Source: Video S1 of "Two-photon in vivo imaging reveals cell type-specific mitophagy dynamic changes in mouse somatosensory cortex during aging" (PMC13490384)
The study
The authors use two-photon imaging through a cranial window in awake, head-fixed male mice to follow mitophagy (removal of mitochondria via lysosomes) in neurons and astrocytes of layer 2/3 somatosensory cortex, at 2-3 months (early-aged) and 18-20 months (old-aged).

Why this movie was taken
It is the example recording of neurons in an early-aged wild-type mouse, untreated. A virus (rAAV-SYN-mt-Keima, label in frame) expresses mt-Keima, a mitochondria-targeted pH-sensitive protein, under the neuronal SYN promoter. Red is mt-Keima emission with 800 nm excitation, a wavelength chosen to favour signal from acidic compartments (mitochondria delivered to lysosomes) over neutral ones; individual mitochondria are not resolved. Single panel, one field of view, 512 x 512 pixels. Recordings were made at about 1 Hz for 5 min; the label says playback is 10x speed. No clock is printed. The scale bar has no printed value (10 µm in the related figure; not stated for the movie).

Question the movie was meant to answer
How is the mt-Keima signal distributed in these neurons in the living cortex, and how does it behave over the recording?

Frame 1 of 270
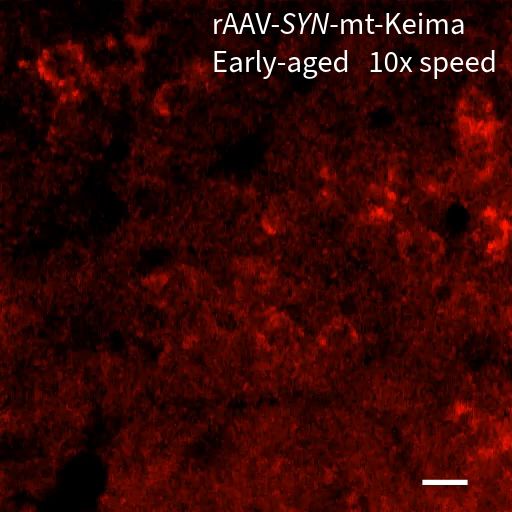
Layer 2/3 neurons of a young adult mouse keep their mitochondria working by discarding damaged ones: an autophagosome encloses the organelle and fuses with a lysosome, whose acid and hydrolases break it down. mt-Keima sits in the mitochondrial matrix and, as known from other work, resists lysosomal proteases, so it keeps glowing after delivery and its acid-favoured signal reports accumulated mitophagy rather than single events. The recording asks where that signal lies in neurons of an awake animal and whether it changes over minutes.

At the start, the signal is already uneven. Several cell bodies carry it as patchy rings or crescents around a dark centre, as expected if mitochondria and lysosomes occupy the perinuclear cytoplasm and are excluded from the nucleus. The brightest clumps within these rims are probably clusters of acidified, mitochondria-laden lysosomes, consistent with degradation concentrating in the soma. Between somata, the neuropil glows weakly and grainily, presumably from mitochondria in densely packed dendrites and axons; some of this could be neutral mt-Keima, since 800 nm favours acidic protein without isolating it. Somata differ in brightness, through either mitophagic load, viral expression or focal depth. The sharp dark voids are probably blood vessels, with smaller gaps perhaps unlabelled cells or nuclei.

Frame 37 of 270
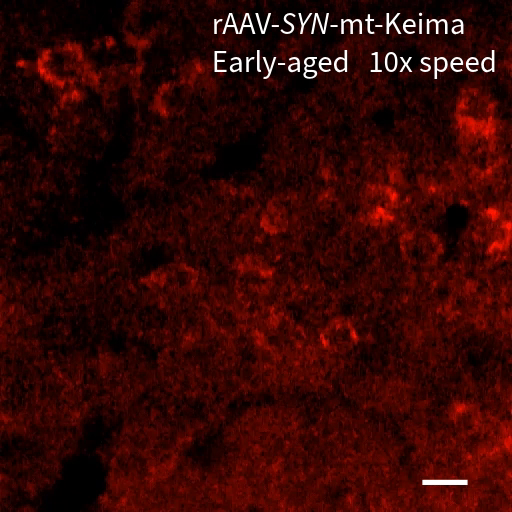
The neurons hold their acidified mitochondrial load steady over this interval, roughly 12 s: each image is shown three times, so the movie holds 90 images, taken here as about 1 s apart. The same somata stay brightest, and their perinuclear clumps persist in place. That fits mt-Keima reporting an accumulated lysosomal pool. In cultured neurons, damaged mitochondria are enclosed within about an hour but acidify many hours later (PMC6959996), so no net change is expected in seconds.

The rims of the mid-field soma and of the pair below it vary no more than they do from one image to the next, so they report neither mitophagy nor a new section through the cells. The round vessel's dark tail also comes and goes between successive images, as small movements of a vessel wall in and out of the optical section might produce. Lateral position is steady. No new acidic focus appears.

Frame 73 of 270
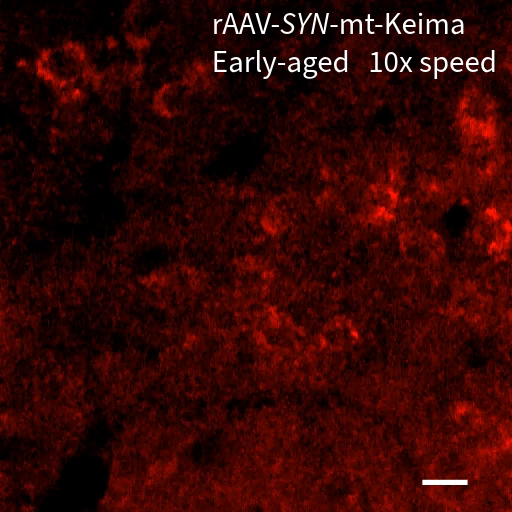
The neurons still show no gain or loss of acidified mitochondria over about another 12 s. The brightest perinuclear clumps, in the soma near the round vessel and in those to its right and above it, keep their positions and brightness, as expected if a long-lived lysosomal pool supplies most of their signal.

The right-hand cell of the lower mid-field pair brightens briefly: its two flanking clumps, the arch between them and its dark centre all rise together in one image about 1 s before the end, then return. A rise shared by the nuclear shadow and the cytoplasm is unlikely to be new lysosomal delivery and is probably optical. The neighbouring and mid-field somata otherwise fluctuate around fixed patterns. The neuropil stays weak and grainy, with no trackable organelle transport, although one small focus above the pair keeps its place and could be a stationary lysosome in a neurite.

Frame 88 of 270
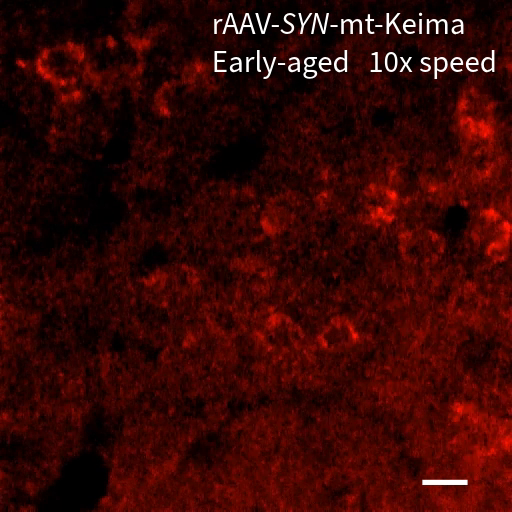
The neurons keep their acidified mitochondrial pool in place over roughly 5 s, far too brief for mitophagic turnover. In the right-hand cell of the lower mid-field pair, two clumps stay on opposite flanks of the dark, probably nuclear, centre, joined by a fainter arch.

The event of this interval comes only in the last image: a soft-edged patch of tissue beside the lower right soma, over 20 µm across if the bar is 10 µm, brightens by about a third. Neuropil, soma and darker gaps there all rise while their pattern stays the same, and no discrete new focus forms. New lysosomal delivery would add puncta over hours, and a change of depth should redraw the structures, so neither fits well. A passing optical change as the animal moves is more likely; a diffuse rise in neutral mt-Keima signal cannot be excluded.

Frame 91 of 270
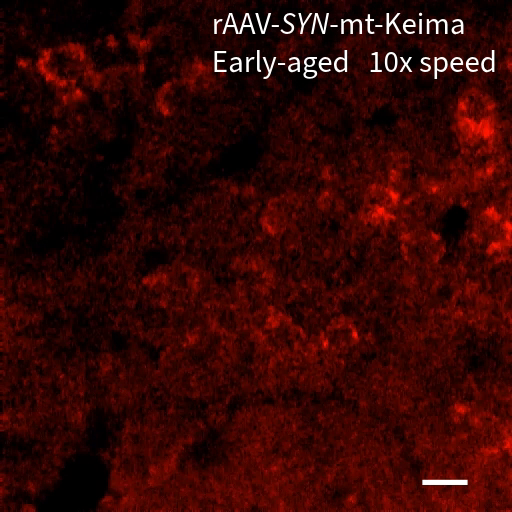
The neurons and neuropil beside the lower right soma return to their usual brightness within one image, about 1 s, leaving the small persistent focus there. Such a rapid reversal rules out a lasting rise in mitophagy, because mitochondria delivered to lysosomes would stay acidic and bright. It fits a passing optical change better, although a brief shift in neutral mt-Keima signal remains possible.

Elsewhere the perinuclear pattern is unchanged. The right-hand cell of the lower mid-field pair keeps both flanking clumps at their usual brightness, with the arch between them slightly weaker. The upper right soma keeps its heavy lower crescent below a dark, probably nuclear, centre. The lysosomal pool therefore shows no detectable change.

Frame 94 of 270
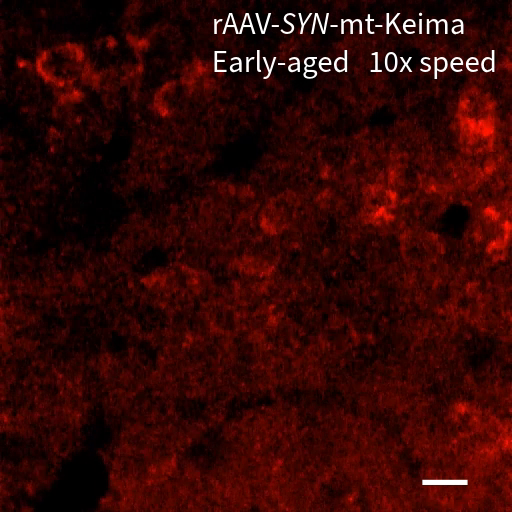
The neurons of the lower mid-field pair dim together with the neuropil around them in a single image, about 1 s later. The affected patch is about 15 µm across if the bar is 10 µm. Its background falls by roughly a quarter and the right-hand cell's two clumps by nearly 40%, yet both remain the brightest points of a faint outline. Degradation, loss of acidity or lysosome transport would not dim two cells and their surroundings at once this fast.

At the same moment the upper right soma brightens, its dark centre included, which argues against bleaching. Because neuropil falls with the cells, and the rest of the field keeps its pattern, a local optical dimming explains most of this; the extra loss in the clumps allows a small depth shift of the pair. The lysosomal load probably persists, and its return at the same sites would support that.

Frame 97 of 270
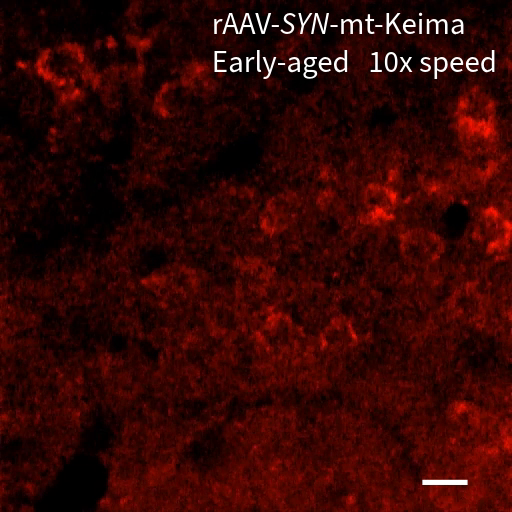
The neurons of the lower mid-field pair recover within one image, about 1 s, and their acidified mitochondrial signal returns at the same sites. In the right-hand cell, both clumps stand again on opposite flanks of the dark, probably nuclear, centre, joined by a fainter arch, and its partner regains an arc over its own centre. The surrounding neuropil recovers with them. This is the return that I said would support persistence: the lysosomal pool was dimmed for an instant rather than degraded or neutralised, since rebuilding it by new mitophagy would take hours.

The clumps come back slightly dimmer than usual but well within their ordinary variation. The upper right soma falls back to its former brightness, and the other perinuclear rings keep their shapes. A brief movement of the awake animal probably caused the episode. Mitophagic load shows no net change.

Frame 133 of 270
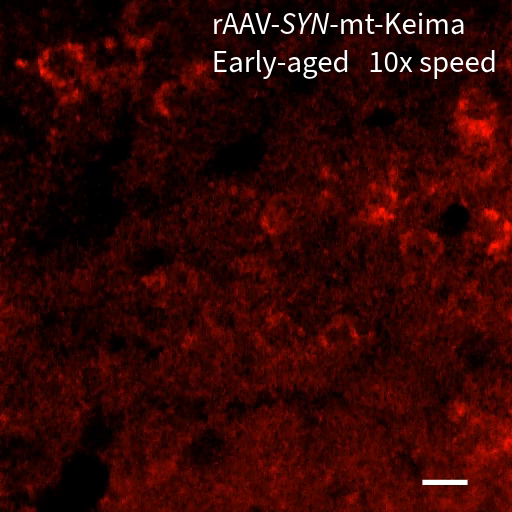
The neurons hold their acidified mitochondrial load in place through roughly 12 s, so the pool that reappeared at frame 97 is stable. In the right-hand cell of the lower mid-field pair, the two clumps stay on opposite flanks of the dark, probably nuclear, centre.

Twice, a patch of tissue dims for a single image: around the mid-field soma about 5 s before the end, and around the pair in the last image. In that last image the pair's neuropil falls by nearly a fifth, the left cell's arc weakens and the right cell's clumps fade only slightly, still in place, while tissue near the upper left ring brightens by a similar amount. Cells and neuropil change together, which again points to a local optical effect rather than lysosomal clearance. The upper left ring and the brightest clumps above and beside the round vessel persist. The neuropil shows no trackable lysosome transport.

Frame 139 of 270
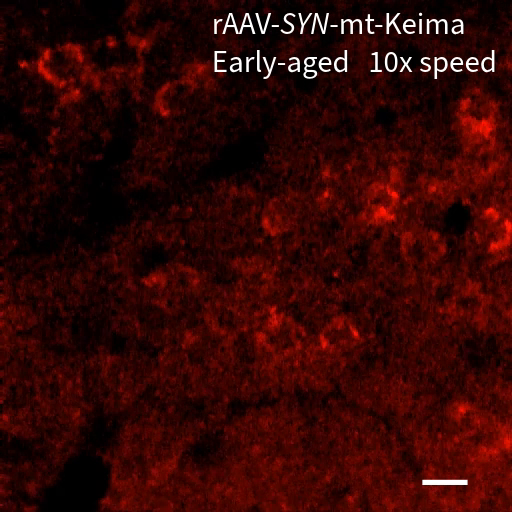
The neurons of the lower mid-field pair regain their acidified mitochondrial signal over two images, about 2 s, which supports reading the dimming at frame 133 as optical rather than lysosomal clearance. The neuropil and the clumps recover first, and by the end the right-hand cell's left clump stands slightly above its usual level while its partner regains a patchy arc. New mitophagy could hardly restore the same sites this quickly.

The mid-field soma shows a small dark centre inside its patch in one image, then looks one-sided again, within its ordinary variation.

The tiny focus in the neuropil above the pair brightens, but it has flickered around the same level since the start without moving, at about twice the signal of its surroundings. It is therefore probably a stationary structure, perhaps an acidified mitochondrion-containing lysosome in a neurite, rather than one that has just formed, travelled or entered focus.

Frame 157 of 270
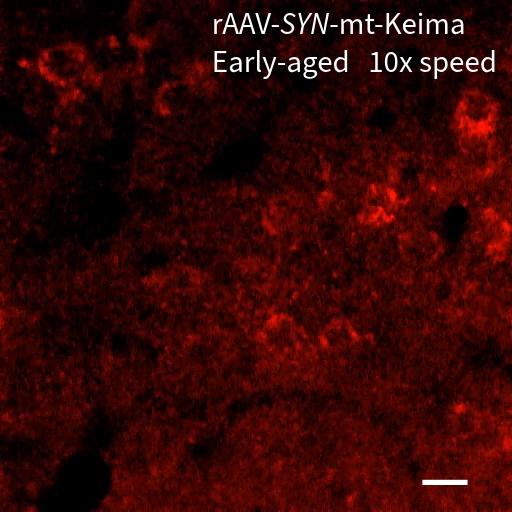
The neurons keep their acidified mitochondrial pool through these roughly 6 s, while several are cut at a slightly different level by the end. The upper right soma shows a clearer ring around a dark, probably nuclear, centre, with its heaviest signal still on the lower side. The soma left of the round vessel shows its compact clump as a more broken, perinuclear patchwork, and the ring below it looks weaker. The vessel's outline lengthens at the same time. Displacement explains this better than lysosomes dispersing in one cell while mitophagy rises in another.

In the last image, tissue around the centre of the field also brightens by about 14%, so the fuller arc in the left cell of the lower pair is probably part of this general rise. The right cell's clumps stay in place. The tiny neuropil focus above the pair persists at its site, as expected for a stationary structure.

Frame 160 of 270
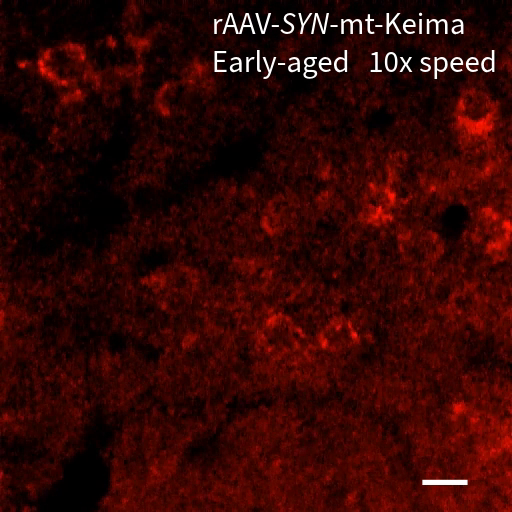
The neurons keep their lysosome-delivered mitochondria at the same perinuclear sites over one image, about 1 s, and stay close to the section reached at frame 157. The upper right soma still shows a dark, probably nuclear, centre above a heavy crescent. In the right-hand cell of the lower mid-field pair, both flanking clumps and the arch between them persist at or slightly above their usual brightness, while the round vessel loses its tail again, as it often does from one image to the next.

Beside the lower right soma, the diffuse brightening seen at frame 88 returns in much the same place but weaker, at nearly a fifth above normal. Recurrence at one site could mean tissue that is especially sensitive to movement, or a local change in neutral mt-Keima signal; the movie does not decide between them. No new focus appears, so a burst of mitophagy is unlikely.

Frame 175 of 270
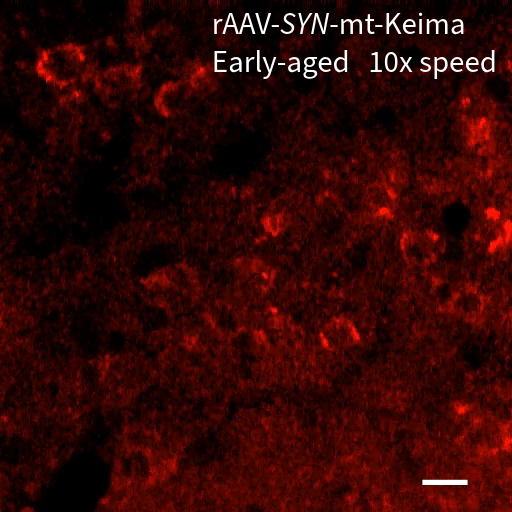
The neurons keep their acidified mitochondrial load nearly unchanged for about 4 s, then the brain jumps to another focal depth in the last image. The faint ring below and left of the round vessel sharpens around a dark, probably nuclear, centre, and fainter rings emerge below the vessel and beside the large lower-left void. The upper right soma loses its dark centre and becomes a compact patch, as expected if the plane leaves its nucleus and grazes the surrounding cytoplasm. The soma left of the vessel shrinks to a small bright clump, the upper-field crescent lengthens, and the small foci beside the upper left ring fade.

The pair's right cell keeps both flanking clumps, brighter than usual. Unlike the local dimming at frame 94, this event redraws structures across the whole field. In other awake mice the cortex shifts axially by several microns (PMC7318612). Mitophagy could hardly build whole rings in a second, so these cells probably already held this load out of focus, and how many neurons appear mitophagy-rich depends partly on depth.

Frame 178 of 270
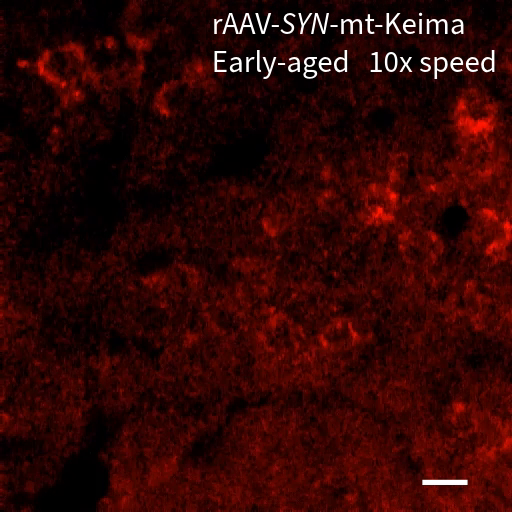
The neurons swing back from the depth excursion within one image, about 1 s, and their acidified mitochondrial load reappears at its former perinuclear sites. The upper right soma regains a heavy crescent below its dark, probably nuclear, centre, and the soma left of the round vessel expands from a small clump into a patchy perinuclear mass. The ring just below that soma fades to a faint outline, while those farther below the vessel and beside the lower-left void largely disappear. Such fast, opposite changes support my reading that these cells held their lysosomal pools out of focus.

The small foci beside the upper left ring return to the brightness they had before the jump. They could be lysosomes in adjoining neurites or part of a neighbouring soma, and they lie at the resting depth only. The right-hand cell of the lower mid-field pair falls back from its brief gain to its usual two clumps. Mitophagic load probably remains unchanged.

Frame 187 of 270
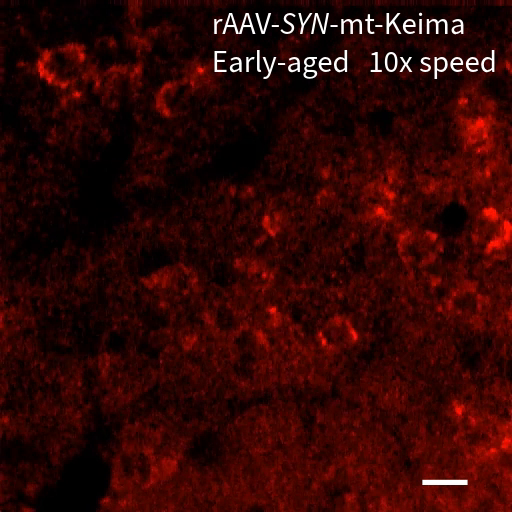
The neurons are carried back into nearly the optical section seen at frame 175, and the same cells show their acidified mitochondria again. The ring just below the soma left of the round vessel firms up over the first 1-2 s. The other changes come together in the last image: faint rings return farther below the vessel and beside the lower-left void, the upper right soma closes to a compact patch, and the soma left of the vessel shrinks to a small clump.

The repeat of this pattern about 4 s later supports my reading that these neurons held their lysosomal pools out of focus throughout; independent bouts of mitophagy would hardly recur in the same set of cells. The lower mid-field pair repeats its part too, the left cell breaking into foci while its partner keeps both clumps. The small foci beside the upper left ring fade again as that ring sharpens, so they probably lie at another depth.

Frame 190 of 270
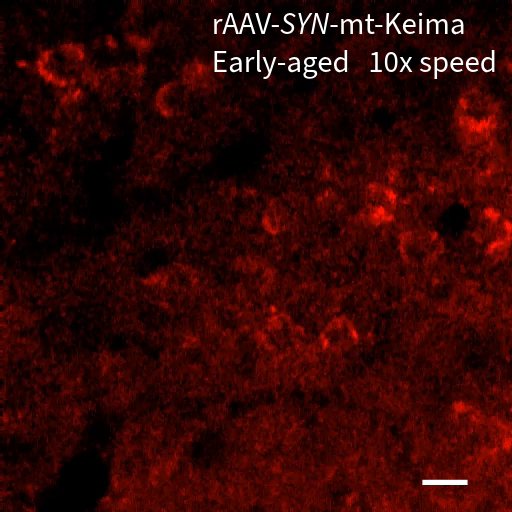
The neurons return within one image, about 1 s, to nearly the section seen at frame 178, carrying the same acidified mitochondrial load. The upper right soma reopens with a heavy crescent below its dark, probably nuclear, centre, and the soma left of the round vessel expands from a small clump into a patchy perinuclear mass. The ring just below that soma weakens to an outline, while those farther below the vessel and beside the lower-left void largely vanish. The small foci beside the upper left ring also reappear, supporting a fixed position at another depth rather than transport.

The brain has now visited the other level twice, for one image each time, probably as the awake mouse moved and resettled. Each level brings back much the same perinuclear pattern, so comparing matched sections is the fairest test of turnover here, and it reveals no clear gain or loss of lysosomal mitochondria. Slow changes within the pool would remain undetected.

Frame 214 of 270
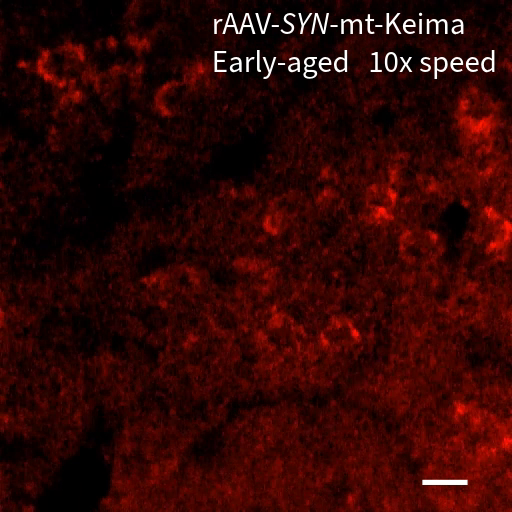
The neurons hold their acidified mitochondrial load at the same perinuclear sites for about 8 s, with no excursion to the other depth seen at frames 175 and 187. In the right-hand cell of the lower mid-field pair, both flanking clumps persist throughout, with a fainter arch between them. The small foci beside the upper left ring also stay put, which again fits fixed lysosome clusters in neurites or a neighbouring cell better than moving cargo.

In the last image, the diffuse patch beside the lower right soma brightens once more by about a third, as at frame 88. The tissue structure within it does not change and no new focus forms, so the flash again looks optical, or at most a brief diffuse signal, rather than rising mitophagy. The round vessel shows its tail, as it does intermittently. This quiet stretch shows a stable pool over several seconds, but cannot measure its slower turnover.

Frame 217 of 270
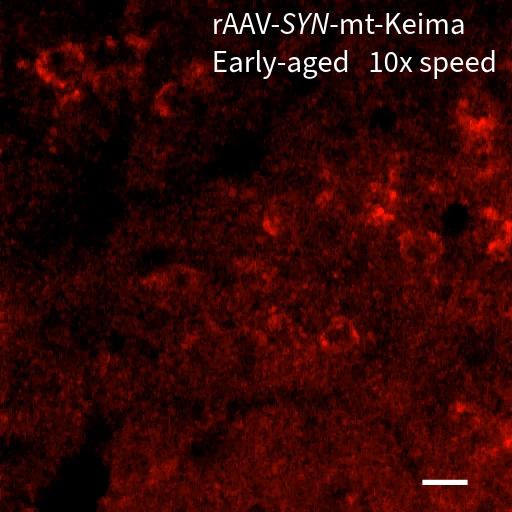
The tissue beside the lower right soma loses its extra brightness within one image, about 1 s, while its small focus persists, so this flash was as brief as the one at frame 88. A lasting rise in lysosomal mitochondria would not vanish this way.

The neurons otherwise keep the same section and the same acidified mitochondrial load. In the right-hand cell of the lower mid-field pair, both flanking clumps stay in place with a slightly fuller lower rim. The ring below the soma left of the round vessel remains visible around its dark, probably nuclear, centre, and the upper right soma keeps its dark centre above the heavy crescent. The rings farther below the vessel and beside the lower-left void stay absent, so the plane has not moved back toward the depth of frames 175 and 187. The vessel's tail disappears, which alone says little because it flickers throughout.

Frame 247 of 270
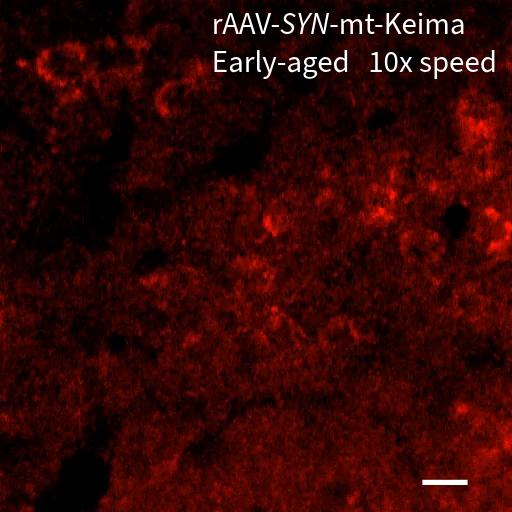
The neurons keep their acidified mitochondrial load in place for about 10 s, until the last image, when two neighbouring patches of tissue change in opposite directions. The lower mid-field pair and the tissue to its right dim: in the right-hand cell the left clump falls to about the level of the rim and the right one fades, both by roughly a quarter to a third. Above them, a patch over 20 µm across (if the bar is 10 µm) brightens by about a quarter, taking the mid-field soma, its neighbour and the neuropil with it.

Neuropil and cells move together within each patch, and somata beyond them keep their shapes, so this is again better explained by a local optical change, perhaps with slight displacement of the pair, than by lysosomal clearance in one neuron and new mitophagy in another. The brightest clumps around the round vessel persist, so overall mitophagic load shows no clear change. Whether the pair's clumps return remains to be seen.

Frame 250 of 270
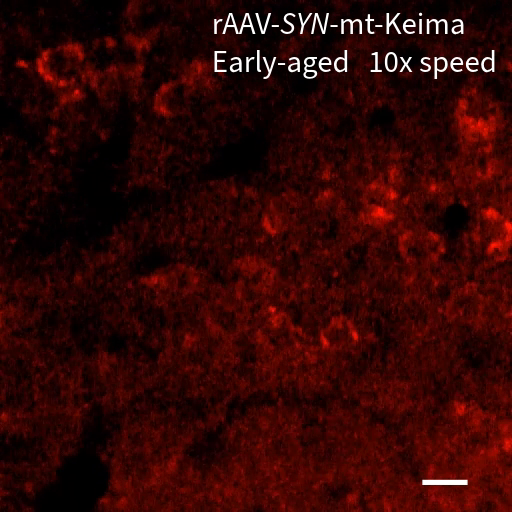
The neurons of the lower mid-field pair recover their acidified mitochondrial signal within one image, about 1 s, answering the question left open at frame 247. In the right-hand cell, both clumps are back on opposite flanks of the dark, probably nuclear, centre at their usual brightness, joined by a faint arch. The patch around the mid-field soma loses its extra brightness in the same step, so the two opposite changes ended together and probably share a cause.

This is the second time that the right-hand cell's clumps have faded strongly and returned at the same sites, after frame 94, with a weaker dip at frame 133. Such repeatability fits a stable lysosomal pool viewed through brief optical disturbances, probably from the animal's movement; clearance followed by new mitophagy could hardly rebuild it so quickly. Mitophagic load shows no clear net change.

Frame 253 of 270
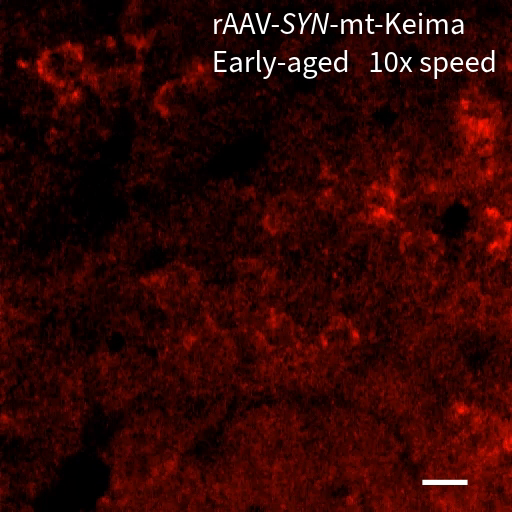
The neurons near the mid-field soma dim with their neuropil for one image, about 1 s later, by about 15%. The soma's own one-sided patch weakens in proportion, so the tissue that flashed brighter at frame 247 now falls below its usual level. Lysosomes cannot be both filled and emptied on this timescale, and the shared change in soma and neuropil again points to an optical effect.

Meanwhile the upper right soma brightens, and most of the rise is in its dark, probably nuclear, centre, which nearly fills in. That could be a slight depth shift that brings overlying or underlying cytoplasm into the section, or stray light. In the right-hand cell of the lower mid-field pair, both flanking clumps stay in place near their usual brightness, and the tissue beside the lower right soma does not change. The lysosomal load shows no clear gain or loss.

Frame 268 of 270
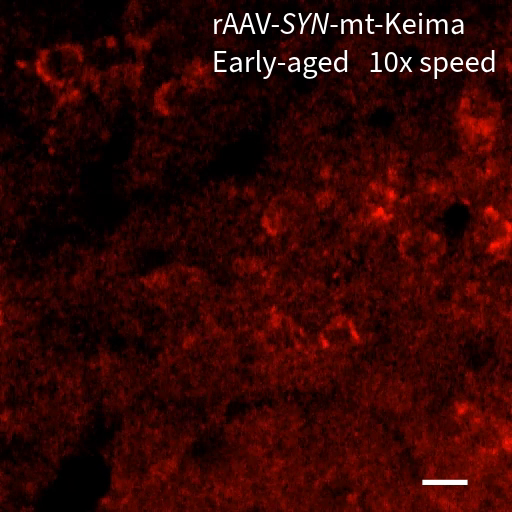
The neurons return to their usual perinuclear pattern of acidified mitochondria in the first image, about 1 s, and keep it for the remaining 4 s or so. The mid-field soma regains its one-sided patch, and the upper right soma its dark, probably nuclear, centre. In the right-hand cell of the lower mid-field pair, both clumps hold on opposite flanks of the nucleus. The vessel's tail still comes and goes, so small movements continue.

At the end of the recording, the brightest somata are still those that stood out at the start, and the somata beside the round vessel and the pair's clumps have lost no signal. The whole field is only about 6% dimmer; the upper left ring and the fine puncta below it have lost more, roughly 10-20%. That uneven loss probably reflects slow tissue drift with slight bleaching. The signal therefore behaves as a stable pool concentrated in somata, consistent with accumulated mitophagy. About 90 s cannot exclude slow turnover, and no individual delivery event is resolved.

